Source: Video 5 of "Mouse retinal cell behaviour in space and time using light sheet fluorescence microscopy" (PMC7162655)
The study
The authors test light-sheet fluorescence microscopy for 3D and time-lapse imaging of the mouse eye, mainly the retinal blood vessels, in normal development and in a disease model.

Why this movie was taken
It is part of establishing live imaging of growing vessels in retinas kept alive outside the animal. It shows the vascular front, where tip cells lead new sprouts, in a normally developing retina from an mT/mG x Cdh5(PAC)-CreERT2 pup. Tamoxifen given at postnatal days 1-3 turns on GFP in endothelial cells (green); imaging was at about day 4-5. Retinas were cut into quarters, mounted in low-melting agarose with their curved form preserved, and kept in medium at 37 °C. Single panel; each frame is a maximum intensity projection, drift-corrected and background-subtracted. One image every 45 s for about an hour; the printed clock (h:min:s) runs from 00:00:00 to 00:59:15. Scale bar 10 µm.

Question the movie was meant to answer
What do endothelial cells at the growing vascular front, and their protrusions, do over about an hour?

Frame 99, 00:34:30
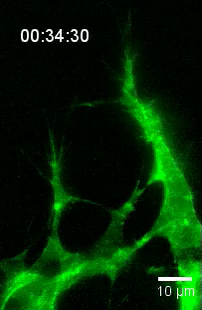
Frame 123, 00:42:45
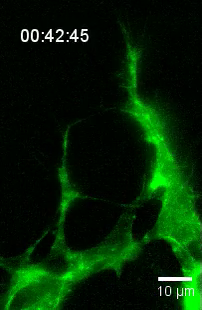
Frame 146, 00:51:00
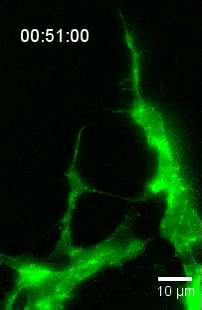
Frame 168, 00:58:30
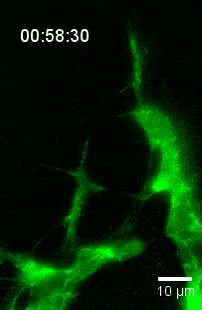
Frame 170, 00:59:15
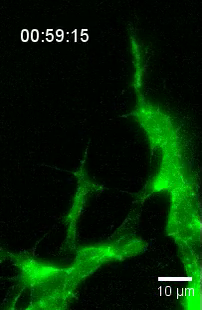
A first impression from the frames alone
The wall between two openings in the network fades, so the leftmost sprout may be losing its root and two meshes may be merging. Seen: until about 34 min the sprout stands on a broad triangular foot that forms the outer wall of the small plexus gap. After about 42 min the outer leg of this foot narrows. By 57:45-59:15 the foot ends in a dim stump with a dark band below it, and the gap looks open toward the space bounded by the slender plexus process. The notes report gap shrinkage and a thinning base, but not this change in topology. Inference: the sprout cell may be releasing its original attachment while being held by the side thread and the slender process. That would be mesh coarsening or early cell detachment at the growing front, rather than loop addition. The foot could instead have moved out of the imaged depth or be too thin to see.

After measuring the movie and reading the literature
One leg of a vessel sprout's base fades
In one sprout at the growing edge of a mouse retinal vessel network, the wall on one side of its base faded over an hour until two neighbouring openings looked joined in the projected image, while the other side of the base still appeared attached.

This rests on one sprout base in one movie. No z-stack, junction marker or later frame is available, so depth and permanence are untested, and a test for a hidden residual film came out against the strictest form of the claim.

The leftmost sprout stands on a two-legged foot. The outer leg walls off a small opening in the plexus; the inner leg runs into the plexus on the right. A slender process later encloses a second opening outside the foot. The reader proposed that the wall between the openings is lost and the sprout may be losing its root.

The fading is real in the pixels. The level separating the openings falls from 107 grey levels at the start to 53 near 33 min, 32 between about 41 and 52 min, and 19 at the end, and no barrier is measurable in 10 of 10 time points over the last 7 minutes. Two of three other walls nearby keep their height; the third halves. The fall begins in the first frames and two brief dips recovered. However, artificial films of up to 20 grey levels, added to the late frames, were also missed because of haze from the plexus. The bright wall has gone from the projection; a thin one may remain. A compression block may sharpen the dark band.

The root is not lost in this sprout. The inner leg's weakest point stays near 55, though overlap in projection could mimic contact.

The best explanation is thinning and withdrawal of the outer leg, seen as fading while the shaft brightens and nearby edges stay sharp. The main rival is movement in depth: the plexus as a whole blurs late, and wall height tracks that blur. Cause, junctions and lumens are untested.

Video 6, from normal plexus, shows by eye a small loop lost and a branch detaching and touching again. The three disease movies do not test the point.

The source paper describes rapid joining and parting. Its Figure 4a shows the wall at 40 min and not at 56 min, unmarked; Figure 7 concerns filopodia, and the reporting form adds nothing. The nearest case is a Y-shaped zebrafish eye vessel losing one arm; retraction of vessel attachments is also known from retina, zebrafish and cornea. What is left is the place and speed: one leg of an active sprout at the mouse retinal front, within an hour. It is a new case of a known kind, of modest interest.

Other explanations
(1) Wall remains as a thin film hidden in plexus haze: about 0.2 (this is thinning without opening). For: ridges up to 20 grey levels escape the test; gap floor is 14-28. Against: 5-frame registered mean shows no ridge, but haze limits that too. 
(2) Foot tilts or leaves the imaged depth: about 0.25. For: late plexus blur, projection only, whole region moves. Against: fading starts before the blur; neighbouring shaft, process and plexus edge are not blurred. 
(3) Processing (rolling ball, compression, bleaching) as the whole cause: about 0.05. For: straight edge near row 256; rolling ball and StackReg used. Against: plexus 218.6 at 93-104 and 253.0 at 154-170, partly saturated, so not dimming; right wall holds. 
(4) Full detachment of the sprout: not seen; inner leg bottleneck about 55 throughout, though overlap in projection could mimic contact.

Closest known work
Nearest: PMC3795766 (passages opened), zebrafish eye: a Y-shaped branch is resolved by one arm detaching. Same: one of two attachments goes. Differs: perfused vessel, hours, with cell death. 
PMC4401640 (passages opened): retinal and zebrafish regression by endothelial retraction, 'anastomosis in reverse'; retinal data static, remodelling plexus. 
PMC4401649 (passages opened): zebrafish pruning down to a last extension that detaches. 
PMC6045577 (passages opened): live mouse cornea, retraction and reverse intussusception over days. 
PMC8669669 (passages opened): coalescent angiogenesis, gaps vanish as vessels fuse, the opposite outcome. 
PMC7162655 (source, passages opened): kiss-and-run contacts at the front. 
Left as new: only the place and time, one leg of an active sprout's base at the mouse retinal front within an hour, in 1 event.

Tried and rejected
Full loss of the root: not seen, inner leg steady. Start at 42 min: rejected. Strictly one-way loss: rejected, two dips recovered. Proof of complete opening: failed, synthetic films up to 20 grey levels are missed; my earlier claim that the slender process proves sufficient sensitivity is withdrawn, since it does not sit in the haze. Global dimming: rejected. Global defocus as sole cause: disfavoured, depth movement of the foot not excluded. Shaft-to-outer-plexus measure falls likewise but shares pixels, so not independent. Disease-model movies as controls: not informative.

